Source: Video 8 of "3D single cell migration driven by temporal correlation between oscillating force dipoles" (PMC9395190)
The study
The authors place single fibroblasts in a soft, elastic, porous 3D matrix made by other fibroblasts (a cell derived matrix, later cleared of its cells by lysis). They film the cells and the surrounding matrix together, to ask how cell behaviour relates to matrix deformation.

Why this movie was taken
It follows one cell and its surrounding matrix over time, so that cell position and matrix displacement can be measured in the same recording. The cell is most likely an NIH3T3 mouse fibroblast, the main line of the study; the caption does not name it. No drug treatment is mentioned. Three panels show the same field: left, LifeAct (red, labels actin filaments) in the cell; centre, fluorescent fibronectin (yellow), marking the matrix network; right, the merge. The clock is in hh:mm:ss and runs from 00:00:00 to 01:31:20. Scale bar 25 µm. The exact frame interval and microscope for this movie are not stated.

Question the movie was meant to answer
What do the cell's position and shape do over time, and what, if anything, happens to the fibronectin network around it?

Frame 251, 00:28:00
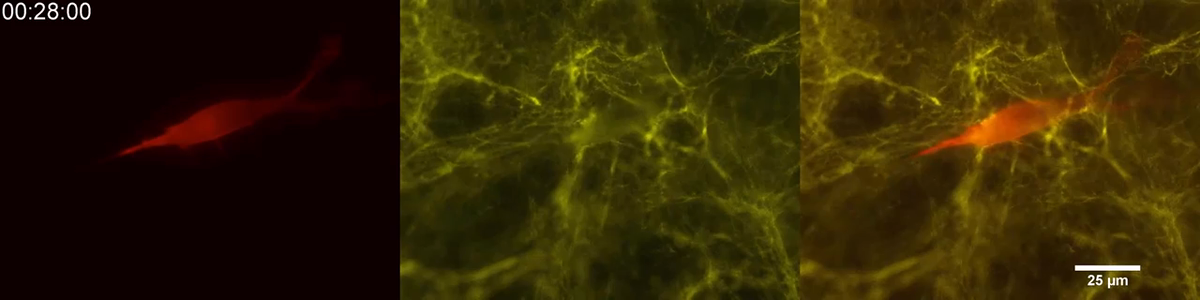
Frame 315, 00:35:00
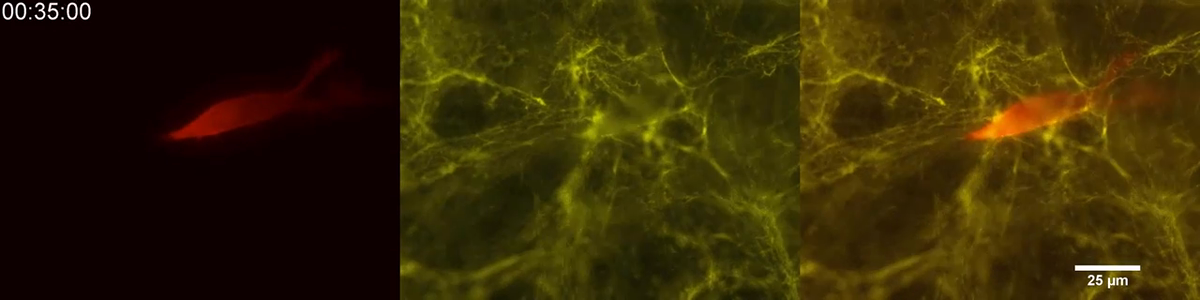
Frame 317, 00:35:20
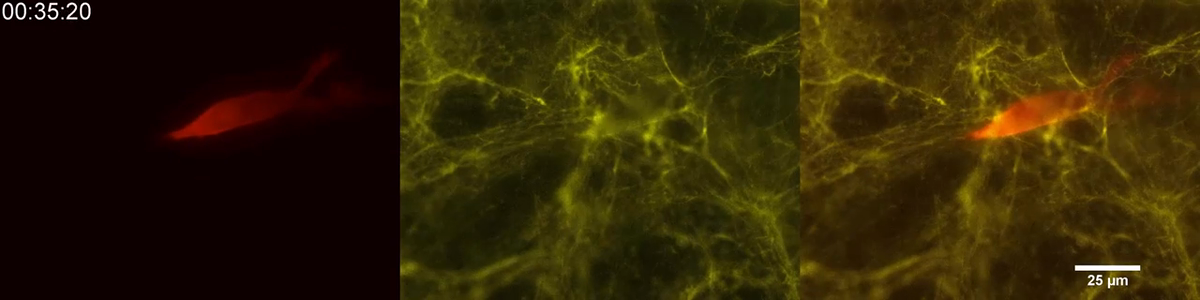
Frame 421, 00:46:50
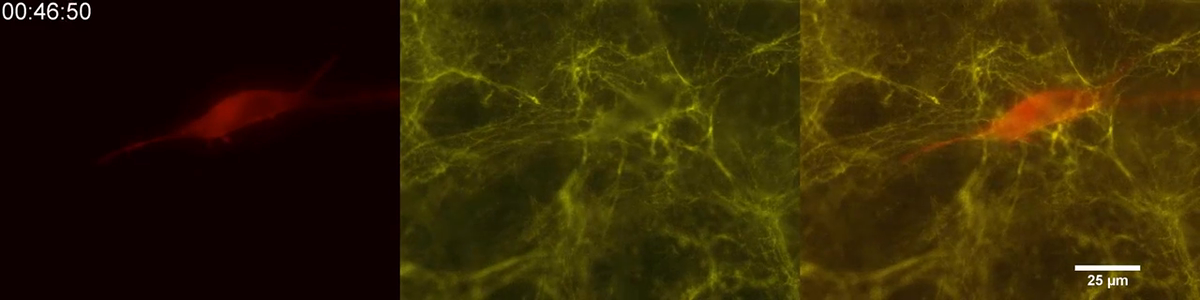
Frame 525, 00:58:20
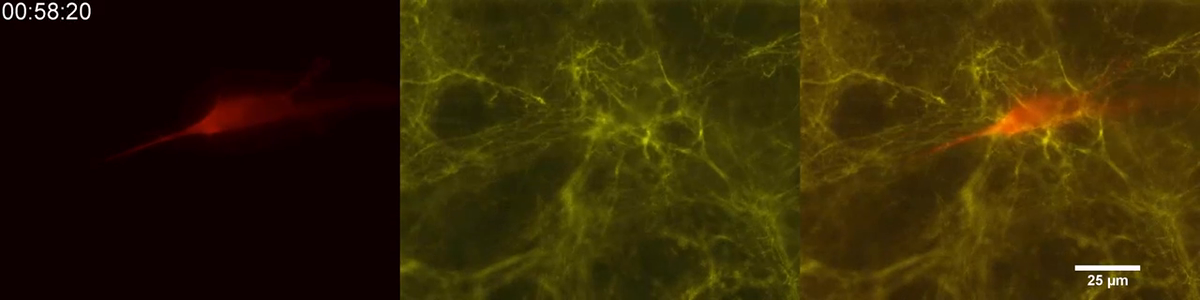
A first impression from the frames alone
The matrix relaxes on both sides without visible detachment, suggesting contractility that switches off rather than grip that fails. Seen: from about 36:00 to 40:00 fibres on both sides spring outward by roughly 3-4 µm, while the rear tip stays in place until about 37:30 and no process pulls away. The earlier fast tail withdrawal (about 28:00-28:40) gave only about 1 µm of brief recoil. A large loss of attachment thus barely unloads the matrix, and a large unloading occurs with no visible loss of attachment. Established: matrix recoils when adhesions break or when myosin force falls. Inference: the main load passes through contacts near the base of the body rather than the tail tip, and the cycle is timed by contractile activity (for example Rho/ROCK pulses) more than by rear rupture. Hidden adhesions under the body could still have released.

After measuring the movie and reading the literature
Matrix springs back while cell tail stays put
In one filmed fibroblast, the surrounding fibres sprang back on both sides in five of five large relaxations without the tail ending up pulled forward, and one sudden tail withdrawal released less of the deformation than any of them, but whether the cell switched off its pull or let go out of sight was not tested.

No movie here can test the central claim, that contractility switches off rather than grip failing: none allows myosin or adhesions to be measured together with the matrix. What follows is one cell, five relaxations and one tail withdrawal.

Between about 36 and 40 minutes the fibronectin moves outward on both sides, on average 2.95 µm behind and 2.63 µm in front; quiet periods give 0.07-0.15 µm. Displacement reverses sign under the rear half of the body. The rear tip stays within 0.4 µm until 37.6 min while the matrix has already moved, then lengthens rearward. The recoil is two-sided in 5 of 5 relaxations, and the tip ends further rearward in 5 of 5, though in one it first moved forward, leaving 4 clear.

Two statements fail. The 28 min tail withdrawal unloaded more than stated, 2.1 µm at the vacated tip and 1.4 µm in front. Its summed squared displacement is below all five relaxations, 22% of the 36-40 event, but 50% at equal duration, and its first minute is comparable. And the upper right fork retracts from about 34 to 42 min, so 'no process pulls away' is wrong.

LifeAct density falls in 5 of 5 relaxations, correlates with contraction at r=0.71 and leads by 0.5-1.0 min; it rose during the one visible detachment. Against this, one of six LifeAct falls, at 50-54 min, came while contraction deepened. LifeAct fell before both sides recoiled in only 2 of 5 events, and compaction could produce part of the signal.

I infer a fall in contractile pull with most attachment retained, at about 50%. The chief rival, at about 35%, is hidden slip at the rear base: the body appears to move about 3.5 µm forward with the front fibres as rear fibres recoil. Rho/ROCK timing is speculation.

The source paper reports the cycles as its main result, uses this cell in Fig 3f-h, and plots its displacement-rate peaks near 28, 38 and 60 min. It assigns extension to loss of focal contacts, citing Video 3, a rendering I could not measure, and calls for joint imaging. Fig 3 supplements 2 and 3 were read by caption only. Slingshot migration in NIH3T3 ties recoil to trailing-edge rupture (PMC6414652). What is left as new is the within-cell comparison, which sits poorly with rear rupture as the cause of the large relaxations but does not exclude hidden detachment.

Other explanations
1. Hidden release or slip of contacts under the body or rear base, the authors' account of extension (about 35%). FOR: the body template moved about 3.5 µm forward by 40.4 min, with the front fibres and away from the rear fibres (match down to 0.88); displacement changes sign sharply there; the tip lagged the rear fibres by about 1 µm near 38 min. AGAINST: the rear tip does not snap forward, and LifeAct dims at about the onset. Untested: no adhesion marker. 2. Slip through the retracting upper right fork (about 10%). FOR: same period; front recoil starts before rear in this event (t20 36.4 against 37.1 min). AGAINST: retraction starts earlier and is slow, another front process persists, and the body moves forward rather than back. 3. Drift, focus or splicing (under 3%): quiet-window noise is 0.07-0.15 µm and the field is two-sided. 4. The LifeAct link alone may be geometric (about 40%); the matrix result would stand.

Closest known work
Nearest opened: PMC9395190 (source): same cell and same cycles; differs in assigning extension to detachment. PMC6414652 (opened in passages): NIH3T3 in soft fibres stretch the matrix, and rupture of the trailing edge, leaving actin and paxillin puncta, gives sudden recoil and slingshot translocation. Same: recoil, actomyosin dependence. Differs: here 5 of 5 large relaxations lack net forward tail movement. What is left as new: within one cell, a measured comparison of one tail withdrawal with five large relaxations that does not fit rear rupture as their cause. Abstracts only: PMC5477492, RhoA activation raises traction and actin flow, which reverses when it stops; PMC3653915, contraction cycles follow calcium oscillations; PMC3767655, after ROCK inhibition zyxin leaves adhesions in about 7-8 min and paxillin in about 16, so zyxin loss alone would not separate force loss from detachment. Steinwachs 2016, cited by the source for single contractile units in 3D gels, was not opened.

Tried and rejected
Drift, defocus and frame jumps: rejected by quiet-window and far-field controls. Tracking rear fibres from frame 317 back to before 24 min saturated the search range; incremental tracking and within-event references replaced it. A first energy proxy returned NaN from an empty far-field mask; repeated in a check. Zyxin loss in Video 3: unmeasurable. Replication of the no-detachment claim in Videos 5 and 7: not possible. Cell area as a better predictor than LifeAct: weaker (0.60-0.68 against 0.67-0.79) but not excluded.

